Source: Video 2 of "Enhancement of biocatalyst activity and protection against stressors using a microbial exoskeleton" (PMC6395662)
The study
The authors coat Escherichia coli, used as a whole-cell biocatalyst, with alternating layers of a polycation (PDADMAC) and silica, and test how this coating affects enzyme activity and the cells' response to stresses such as drying, freezing, heat, lysozyme and protozoa.

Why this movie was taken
It belongs to the protozoa exposure test. Bacteria were mixed with a commercial protozoa mixture (Amoeba, Paramecium, Chilomonas, Stentor, Euglena and Volvox). A companion movie shows coated bacteria; this one is taken to show uncoated bacteria, although its caption does not say so. Green is probably GFP-expressing E. coli DH5α, a strain used in the paper, and grey is probably transmitted light; neither is stated for the movie. Which protozoan species are in view is not stated. Single panel, 457 frames; frame interval and total duration are not given. Scale bar 50 µm.

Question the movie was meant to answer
How do protozoa and E. coli behave when together, and do the protozoa take up the bacteria or not?

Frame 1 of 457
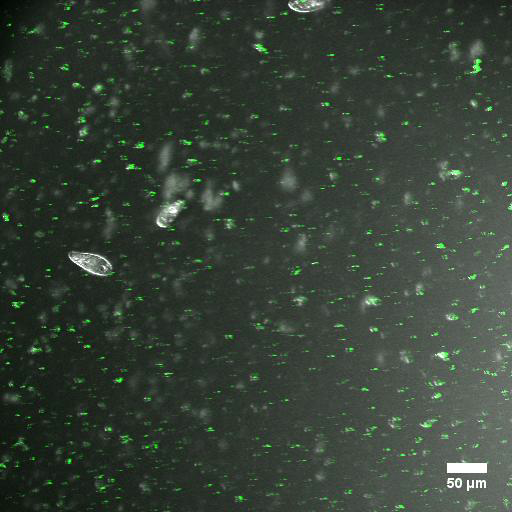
Two populations share this fluid: bacterial prey, and single-celled eukaryotes that may eat them. The prey are probably GFP-expressing E. coli, seen as hundreds of small fluorescent specks, many apparently single cells or small groups and some clumped into aggregates several micrometres across. Nearly all are smeared along the same line, which suggests an imaging effect rather than swimming.

Among them are three sharply outlined protozoa. The clearest is about 60 µm long, pear-shaped and tapered at one end, with a round vesicle near its broad end that is probably a contractile vacuole, which expels water. That form suggests a small ciliate, rather like Tetrahymena and shorter than a typical Paramecium, though one frame cannot settle this.

In bacteria-eating ciliates generally, beating oral cilia drive water into a mouth, where particles are packed into food vacuoles that acidify and digest them. A Tetrahymena isolate does take up GFP-expressing E. coli this way [PMC4017142]. The test here is whether fluorescent spots travel with the predator.

The pear-shaped cell holds no clear fluorescence. The third cell, only partly in view, has a compact fluorescent spot within its outline, the first food-vacuole candidate, though bacteria above or below it would look the same. Signal at the edge of the granular neighbour is equally ambiguous. Because acid dims GFP, absence of signal does not exclude earlier feeding.

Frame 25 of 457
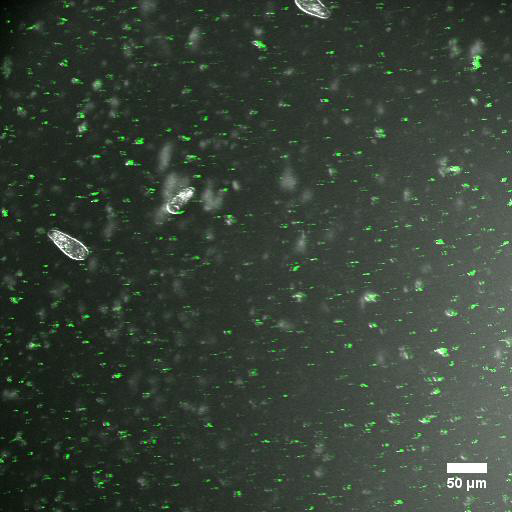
The protozoa are cruising slowly through the prey without visibly taking any in. The pear-shaped cell travels tapered end first by about 35 µm, less than one body length. Its granular neighbour glides about 20 µm on another heading, while the third cell mainly turns. These independent paths fit active swimming, probably by beating cilia, although cilia are not resolved.

The bacteria behave differently: individual specks and clumps keep their arrangement and shift together by only about 5 µm, while blurred aggregates nearby stay put. Most are therefore probably drifting passively, not swimming freely.

The pear-shaped cell looks slimmer and its vesicle is less distinct, which could reflect rolling, a focus change or vacuole emptying. It still shows no clear internal fluorescence. The granular neighbour's rear-margin fluorescence keeps its place on the tail throughout the glide, so bacteria attached to it or held inside fit better than bacteria it merely crosses. The third cell's compact spot also shifts sideways with the cell by about 10 µm before it is lost at the edge of view, which links it to the predator but does not show whether it is inside.

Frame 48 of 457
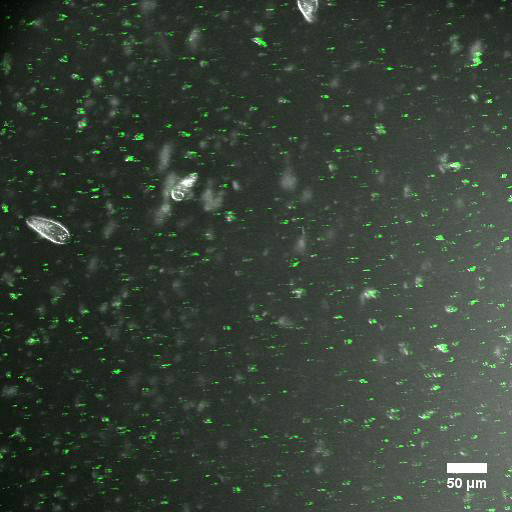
The predators keep swimming and turning among the prey, still with no convincing capture. The pear-shaped cell advances another 30 µm or so, tapered end first, and meets a faint fluorescent patch just ahead of its tip. The patch then appears along its flank as the cell passes, then becomes hard to see. Bacteria brushed aside or hidden beneath the cell would explain this at least as well as ingestion, because no compact spot is seen travelling inside.

The granular neighbour moves less, about 16 µm including a slight drift shared with the bacteria. Its rear-margin fluorescence keeps pace with the tail for roughly the first two-thirds and then weakens. Bacteria passed over would have dropped behind sooner, so bacteria stuck to the tail or held inside it seem likelier, and shedding, tilt or acid dimming could explain the loss. A round vesicle becomes clearer near its trailing end; it is probably a filling contractile vacuole, but a focus change or food vacuole could look similar. The third cell swings to a new heading.

Bacterial landmarks keep their arrangement as they drift, so the swimmers barely stir them.

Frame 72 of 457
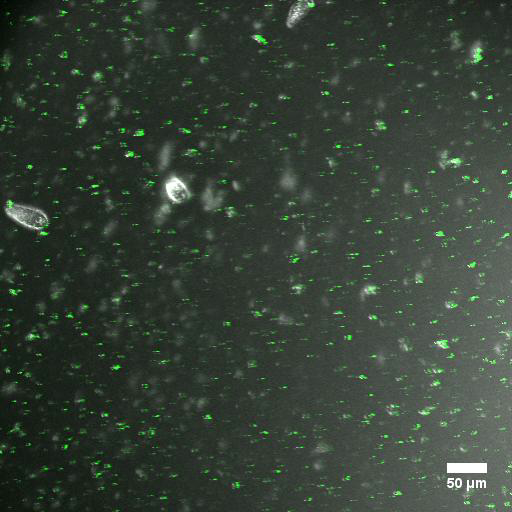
The pear-shaped cell swims into bacterial clumps, but still without a demonstrated capture. It advances about 30 µm, and its tapered front end reaches a clump that has barely moved. If its mouth lies near that end, as in Tetrahymena-like ciliates, the contact could precede feeding. The clump stays bright and recognisable, however, and no fluorescence enters the cell body.

Another bacterial patch emerges from under the cell's rear flank and stays put as the cell moves on. These bacteria were probably hidden beneath or above the cell, which supports the earlier suggestion that the patch lost from view near frame 48 was masked rather than eaten. A round vesicle is distinct again near the broad end, consistent with a refilling contractile vacuole or with rolling.

The granular neighbour pivots almost in place, and its outline becomes shorter and rounder, probably because it tilts toward the viewing axis. The third cell swings its pointed end around. A compact fluorescent spot shows at its rear flank near frame 54, vanishes as the cell blurs, then returns brightly at the rear flank by the end. Bacteria carried in or on the cell and turned through focus would do this, though separate clumps met twice are not excluded.

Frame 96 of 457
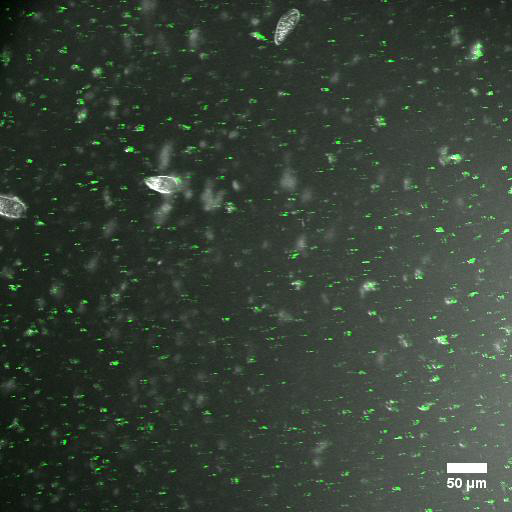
The third cell now carries a fluorescent spot for a short distance, while the pear-shaped cell passes its prey by. The third cell swims fully into view, tapered end first, and over the first half of the interval a compact spot at its rear flank travels about 10 µm with it, against the shared drift. The spot then fades within the outline, and no bright clump is clearly left behind. That favours bacteria stuck to the cell or held in a vacuole that rolls out of focus or dims in acid, over bacteria merely crossed.

The pear-shaped cell moves another 30 µm or so and is now partly out of view. The clump at its front end slides back along its flank as it advances, roughly holding its place while it fades, and the patch behind its tail is left behind. That argues against capture of the whole clump, though the loss of a few bacteria could not be seen.

The granular neighbour turns and lengthens to about 45 µm, supporting the idea that its rounded outline came from tilt. Fluorescence strengthens at its trailing margin and then fades only partly, keeping its place on the tail as the cell swings and advances. It partly projects beyond the outline, so bacteria stuck to or dragged by the tail seem likeliest.

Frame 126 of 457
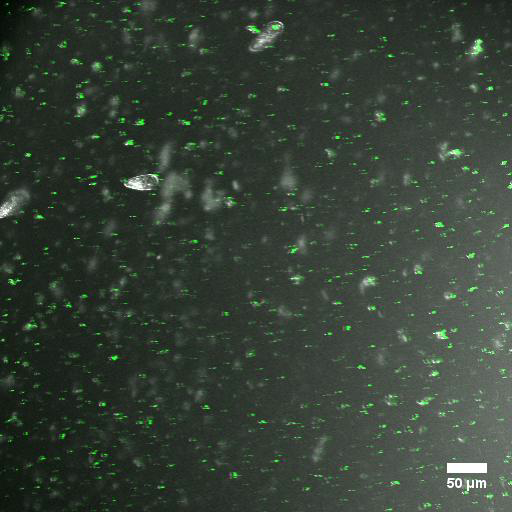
The third cell now offers a serious candidate for internal fluorescence, though uptake is not yet shown. It swims about 30 µm, tapered end first, and meets a bright bacterial clump. The clump ends up beside its flank, still bright and displaced only a little beyond the general drift, so it has not been swallowed whole. Over the last third of the interval a separate compact fluorescent spot appears within the cell's broad rear and moves about 10 µm with it. A food vacuole packed with bacteria could look like this. Bacteria the cell merely crossed should not keep pace, but bacteria stuck to its surface would.

The granular neighbour advances about 22 µm, leaving an out-of-focus aggregate behind. The fluorescence at its rear margin narrows but still marks the tail at the end, so it is carried along, most simply as bacteria adhering there or trapped in the wake. A rounded compartment, perhaps a contractile vacuole, becomes clearer near its rear.

The pear-shaped cell pivots at the edge of view, its rear blurring as it probably tilts out of focus.

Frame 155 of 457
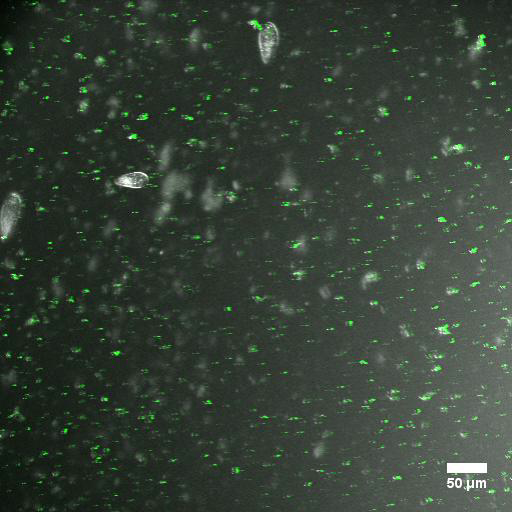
The third cell's compact fluorescent spot fades but comes back, which strengthens its link with the predator. It thins to a faint arc in the broad rear within the first few frames, returns there as a compact spot about a third to halfway through, and weakens again, while the cell swings its tapered end round by roughly 50–60° and advances only about 10 µm. Bacteria held in or stuck to the rear, turned through focus as the cell rolls, explain this better than acid dimming, which should not reverse so quickly. Bacteria lying above or below the rear remain possible because travel is short. The bright clump beside it persists outside the cell and shares most of the bacteria's slow drift.

The granular neighbour swims about 19 µm beyond the shared drift, tapered end first, and its rear-margin fluorescence declines gradually to a small remnant. No bright clump is clearly left behind, so slow shedding or rolling fits.

The pear-shaped cell pivots until most of its body is back in view. A small fluorescent patch appears at its leading tip by the end, which could be prey near its mouth, but contact is not yet ingestion.

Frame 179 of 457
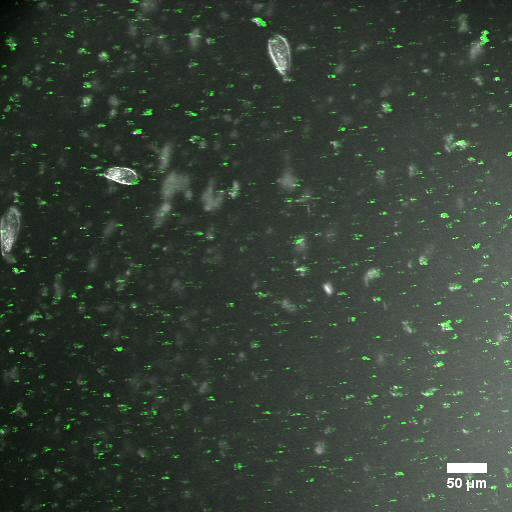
The third cell parts from the bright clump that was beside its rear. It moves about 24 µm beyond the shared drift, tapered end first, and the clump drifts only about as far as the other bacteria, so that clump was a neighbour, not a meal. Early on a fluorescent patch shows again inside the cell's broad rear, distinct from the clump, then disappears as the cell pulls away. Its repeated return to the same pole suggests bacteria in or on the cell that pass through focus, but it is lost before transport can be tested over the whole swim. Faint specks near the cell's tip late on could be its next encounter.

The pear-shaped cell advances about 20 µm, and the fluorescent patch at its tip is not carried along. It was probably passed or pushed out of view, though swallowing a few bacteria cannot be excluded.

The granular neighbour moves about 15 µm and turns slightly, and fluorescence returns at its rear margin in about the second half, protruding beyond the outline. The cell hardly advances during that time, so travel with the body is only weakly tested. The protrusion favours bacteria adhering to the tail over a food vacuole.

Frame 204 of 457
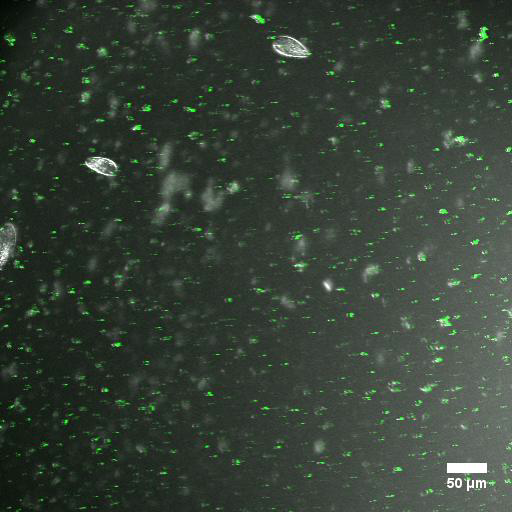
The granular neighbour gives another transport test. It swims about 22 µm, tapered end first, and for roughly the first half or more its rear-margin fluorescence keeps pace with its tail instead of staying with the drifting bacteria. Because the patch juts beyond the outline, bacteria stuck to the cell or dragged in its wake fit better than bacteria held inside. It then weakens and is almost lost while the cell keeps going. A shed or dispersed clump fits, but no bright clump is clearly left behind to settle it, so rolling or dimming in acid remains possible. Fluorescent specks at the tip also disappear as the cell passes, without a bright spot forming inside.

The third cell swings its tapered end round by about 60°, mostly early on, and advances little afterwards, so its reorientation is active steering rather than drift. In the second half a faint fluorescent speck sits at its tapered tip and shifts with it. If the mouth lies near that end this could be prey at the mouth, but nothing is seen entering.

The pear-shaped cell swims farther out of view past a clump that stays bright beside it, another encounter without visible capture.

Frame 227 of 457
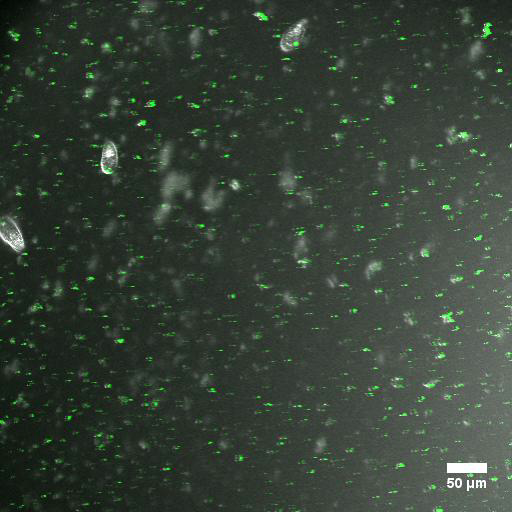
The predators have mostly stopped travelling and are turning nearly on the spot. With the bacterial drift set aside, the granular neighbour and the third cell each advance less than about 10 µm while swinging their tapered ends through roughly 65°, in opposite senses. These opposed turns in a shared drift point to steering, probably by uneven ciliary beating. In ciliates generally, slowing beside food can help feeding, but no such response is demonstrated here.

The granular neighbour regains rear-pole fluorescence early in its turn, and the signal then follows the swinging pole to the end. Because the pole moves only slightly, this modestly supports bacteria stuck to or held inside the rear, not capture.

The third cell develops a compact, round fluorescent spot within its broad rear, faint about halfway through and bright, about 8 µm across, by the end. It already shifts about 8 µm with the turning rear, which fits a food vacuole coming into focus, though bacteria stuck to the surface would look the same. The speck at the cell's tip is no longer seen, but no movement of bacteria from tip to spot is visible.

The pear-shaped cell pivots back partly into view, with one end near the bacterial clump it passed earlier and no clear internal fluorescence.

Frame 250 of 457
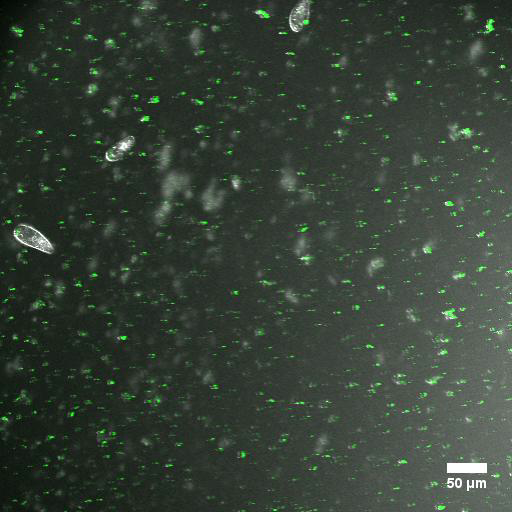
The third cell now gives the best evidence yet for carried bacteria. It swims about 20 µm beyond the shared drift, tapered end first, and a round fluorescent spot about 7 µm across can be followed continuously, keeping nearly the same distance from its rear. A newly uncovered clump is therefore excluded: these bacteria travel with the predator. The spot shifts to the flank and overlaps the outline, however, so rolling could have brought there either a food vacuole lying just under the surface or bacteria stuck to the outside.

The granular neighbour loses about half its rear-pole fluorescence early while it keeps turning, about 45° in all, and advances only about 10 µm. A fluorescent patch then forms deeper within the broad rear and is still there at the end. It could be bacteria held inside or lying on the upper or lower surface.

The pear-shaped cell swims back fully into view, tapered end first, its heading swinging one way and then partly back. Small fluorescent specks appear within its broad rear outline late on, near bacteria it is passing. No entry through a mouth is seen, so these are untested candidates.

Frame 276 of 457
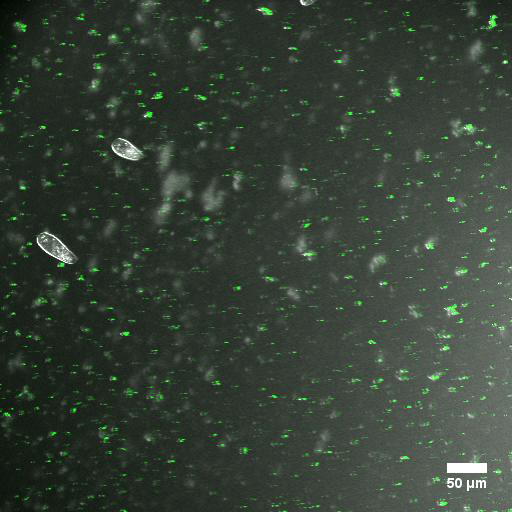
The third cell keeps its fluorescent spot until that part of the body leaves view. The round spot, still about 7 µm across, is carried a further 20 µm or so beyond the shared drift, and it moves from the flank toward the midline of the broad rear as the cell apparently rolls. Only about two-thirds of the way through is it cut off at the edge of view, and no fluorescence remains where the cell has been. Bacteria merely above or below the cell cannot explain this. A food vacuole packed with E. coli fits well, but a clump stuck to the surface would roll in the same way.

The pear-shaped cell advances about 30 µm beyond the drift, tapered end first. The specks in its rear outline stay there at first but fade by about halfway. Shedding, rolling, acid dimming or bacteria briefly overlapped all remain possible. At the end its front flank lies beside a bright clump that is still outside, and no entry is visible.

The granular neighbour swings its tapered end steadily through roughly 65–70° with little advance, continuing its active steering. The patch in its broad rear persists early, then fades as the cell turns, leaving no clear internal fluorescence.

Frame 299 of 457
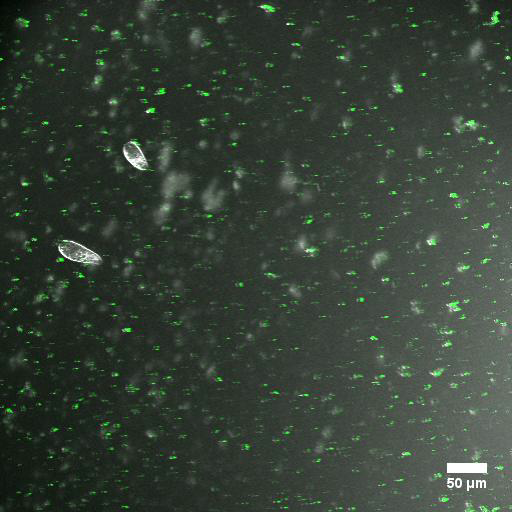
The pear-shaped cell swims past another meal-sized target without taking it. It moves about 29 µm beyond the shared drift, tapered end first, while veering by roughly 15°. The bright clump that lay beside its front flank is now beside its rear, having moved only with the drift, so it was bypassed rather than swallowed whole. No compact fluorescent spot appears in the cell, though a few bacteria dimmed by acid could escape notice.

The granular neighbour now couples turning with travel, advancing about 15 µm as its tapered end swings through roughly 30°. Fluorescence returns early at its rear margin and stays near that pole as it moves. This again suggests bacteria stuck to the surface, dragged along or held inside, but newly uncovered bacteria are not excluded. A rounded compartment near the rear becomes clearer, perhaps a filling contractile vacuole.

The third cell leaves view, so its candidate carried bacteria cannot be tested further here.

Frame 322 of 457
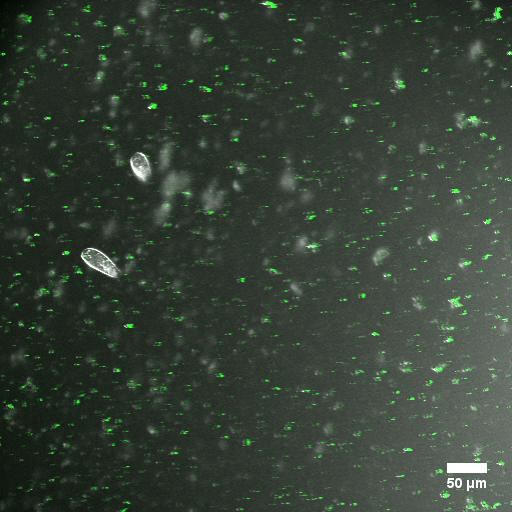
The pear-shaped cell completes its bypass of the bacterial clump. It swims about 28 µm beyond the shared drift, tapered end first, and veers by about 10°. The clump beside its rear at the start stays bright and is now clearly behind it. That clump moves only a few micrometres beyond the drift, toward the path the cell vacated, so the cell's wake may have tugged it slightly. No convincing compact fluorescence develops inside the cell.

The granular neighbour swims faster than before, about 20 µm beyond the drift, while its tapered end swings through roughly 20°. Its rear-margin fluorescence keeps pace for about the first third, then fades and is nearly gone by the end. Bacteria loosely held at the surface or in the wake, then shed, fit this repeated brief travel. However, no clear released clump is left behind, and the tip blurs, probably through tilting, so a vacuole turning out of focus or GFP dimming in acid remains possible.

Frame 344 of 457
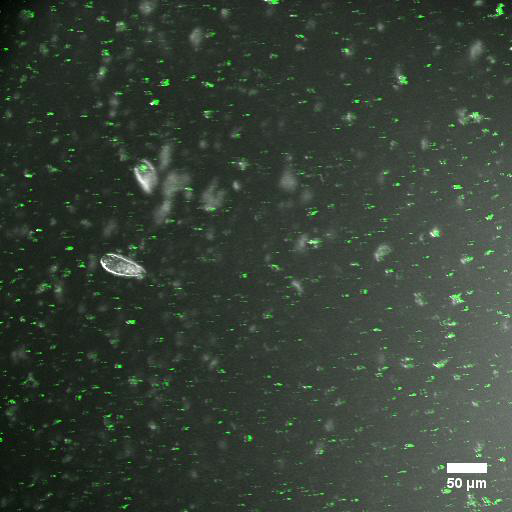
The granular neighbour now shows its clearest candidate for internal bacteria. After swimming tapered end first with little signal inside, it develops a compact fluorescent patch, roughly 10 µm across, within its broad rear over about the last third of the interval. Unlike the earlier signal at its margin, this patch lies inside the outline, where a food vacuole packed with E. coli could sit.

No bacteria are seen entering a mouth, however, and the front and outline blur as the patch brightens. The cell is probably tilting or changing depth, which could bring an older vacuole into focus or reveal bacteria above or below it. The cell advances about 17 µm beyond the shared drift overall, but only a few micrometres once the patch is bright, so transport is not yet tested.

The pear-shaped cell swims about 28 µm beyond the drift, veering by 10–15°, and still carries no convincing fluorescent spot.

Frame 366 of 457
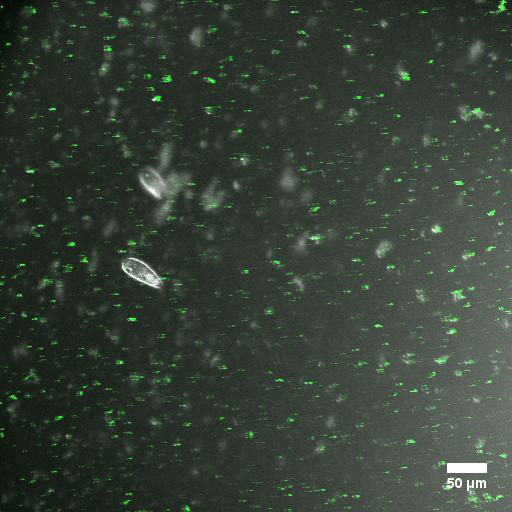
The granular neighbour's best candidate for internal bacteria fades before it can pass a full transport test. Its rear patch is already weaker early in the interval, shrinks to a small spot and is barely detectable by the end, staying within the broad rear as it dims. The cell meanwhile advances about 13 µm beyond the shared drift and swings its tapered end by 15–20°. No comparable clump remains where drift alone would have left the patch, although nearby bacteria stay visible. This modestly favours bacteria held in or on the cell over a clump it merely crossed.

GFP dimming in an acidifying food vacuole would fit, but so would tilting of this still-blurred cell, and without a frame interval the fading cannot be compared with known acidification times.

The pear-shaped cell swims about 25 µm beyond the drift, veering roughly 15°, still without convincing internal fluorescence. A small round vesicle near its broad end fits a contractile vacuole.

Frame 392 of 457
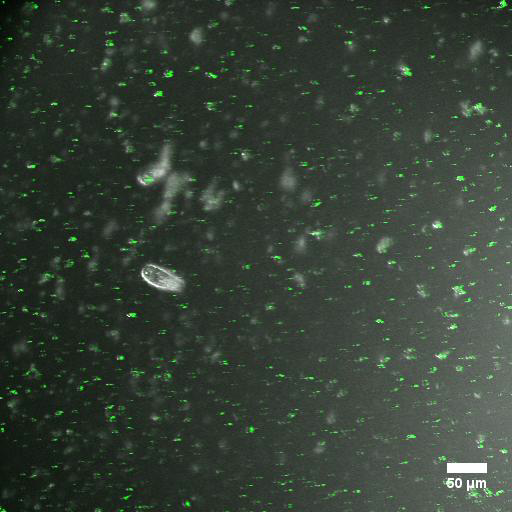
The granular neighbour regains its rear fluorescent patch, which changes the reading of its recent fading. While its tapered end swings through nearly a right angle with little net travel, a small spot reappears in the broad rear, grows into a bright patch about 10–15 µm long and stays there to the end. Return at the same pole suggests bacteria held in or on the cell, repeatedly turned into and out of focus. This weakens my earlier suggestion that the patch faded through acid dimming, which would not readily reverse so soon, although a fresh vacuole remains possible. The cell barely moves once the patch is bright, so transport is only weakly tested, and entry through a mouth is still unseen. Its blurred front end now overlaps an out-of-focus aggregate, but contact at the same depth is not shown.

The pear-shaped cell swims about 27 µm beyond the shared drift, tapered end first, its tip blurring as it probably tilts. It still holds no convincing fluorescent spot, despite sharing the same prey.

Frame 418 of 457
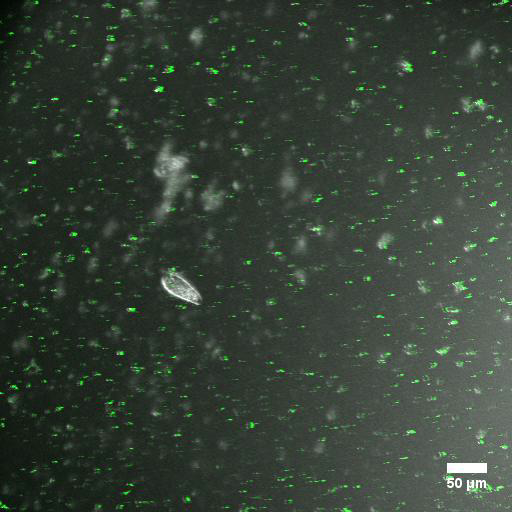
The granular neighbour loses its rear patch again, just as its body changes attitude. The fluorescence weakens within the first few frames and is undetectable by about a third to halfway through, while the cell moves into the area of the out-of-focus aggregate and its outline goes from long to round and blurred. It is probably pitching steeply and leaving the focal plane. That fits the earlier idea that bacteria at this pole are turned into and out of view, but shedding or acid dimming cannot be excluded, so uptake is still unproven. Nor is grazing on the aggregate shown: it stays almost still while the sharply focused bacteria drift a few micrometres, so it probably lies at another depth.

The pear-shaped cell levels out instead, its tapered tip sharpening as it swims about 28 µm beyond the drift and veers roughly 15°. Fluorescent specks lie against its broad rear by the end, but they look like bacteria being passed, and no compact spot is clearly carried inside.

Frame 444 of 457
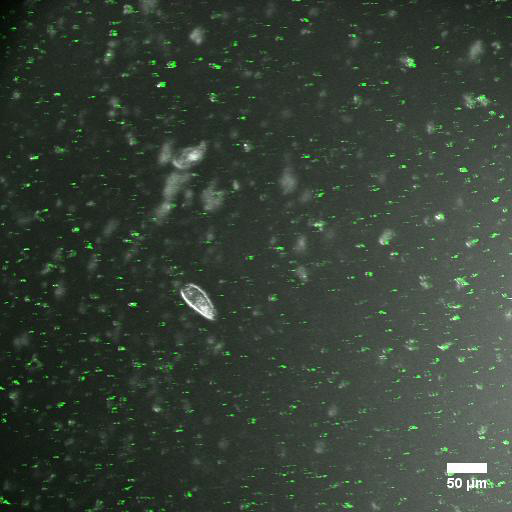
The granular neighbour levels out and swims clear of the aggregate it had been overlapping. Its rounded, blurred outline lengthens to about 40 µm over the second half of the interval, and it ends about 20–25 µm away. This supports the earlier reading that it had pitched steeply. The aggregate keeps its place and general form, so no obvious feeding on it is shown. The rear fluorescent patch does not return as the cell flattens. That slightly favours loss of those bacteria, but the cell is still out of focus, so a retained food vacuole could be hidden.

The pear-shaped cell advances about 27 µm beyond the shared drift, tapered end first, veering by roughly 10°. The specks against its broad rear fall behind and fade instead of travelling with it, confirming that they were probably bacteria being passed. Faint signal within the rear midway is gone by the end, so it too fails as evidence of uptake, although acid dimming or a focus change could hide a few swallowed bacteria.

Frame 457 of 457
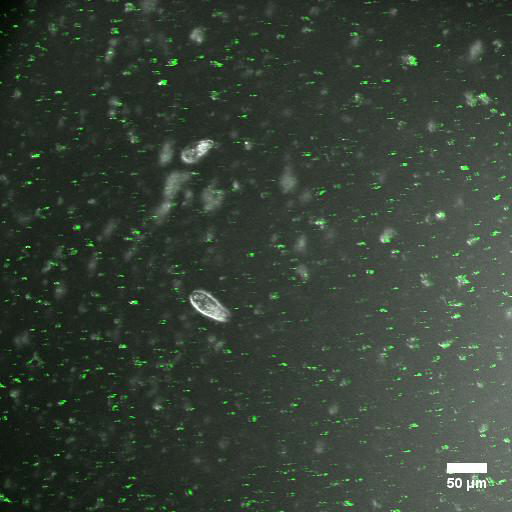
The granular neighbour returns to focus and gives the last feeding test of the movie, with no sign of retained bacteria. It advances about 10 µm beyond the shared drift, tapered end first, and its outline sharpens steadily to about 45 µm long, so it has finished levelling out. Fluorescent specks cross its tapered tip midway but are not seen moving inward, and its broad rear shows granular contents without a fluorescent patch. This makes a bright vacuole merely hidden by blur less likely and strengthens the case that the bacteria there were shed, though rolling or acid dimming could still conceal them.

The pear-shaped cell covers about 15 µm beyond the drift and veers roughly 10°. That matches its earlier pace per frame, so this predator has cruised steadily without an obvious pause to feed. Its interior is well resolved and holds no clear fluorescence.

The movie ends with prey still plentiful. The predators repeatedly met bacteria, and two of them carried fluorescence with them for a time: the granular neighbour at its rear, and the third cell, now gone, as a compact spot. Carriage is therefore well supported, but entry through a mouth was never seen, and a few swallowed, dimmed cells could have gone unnoticed.

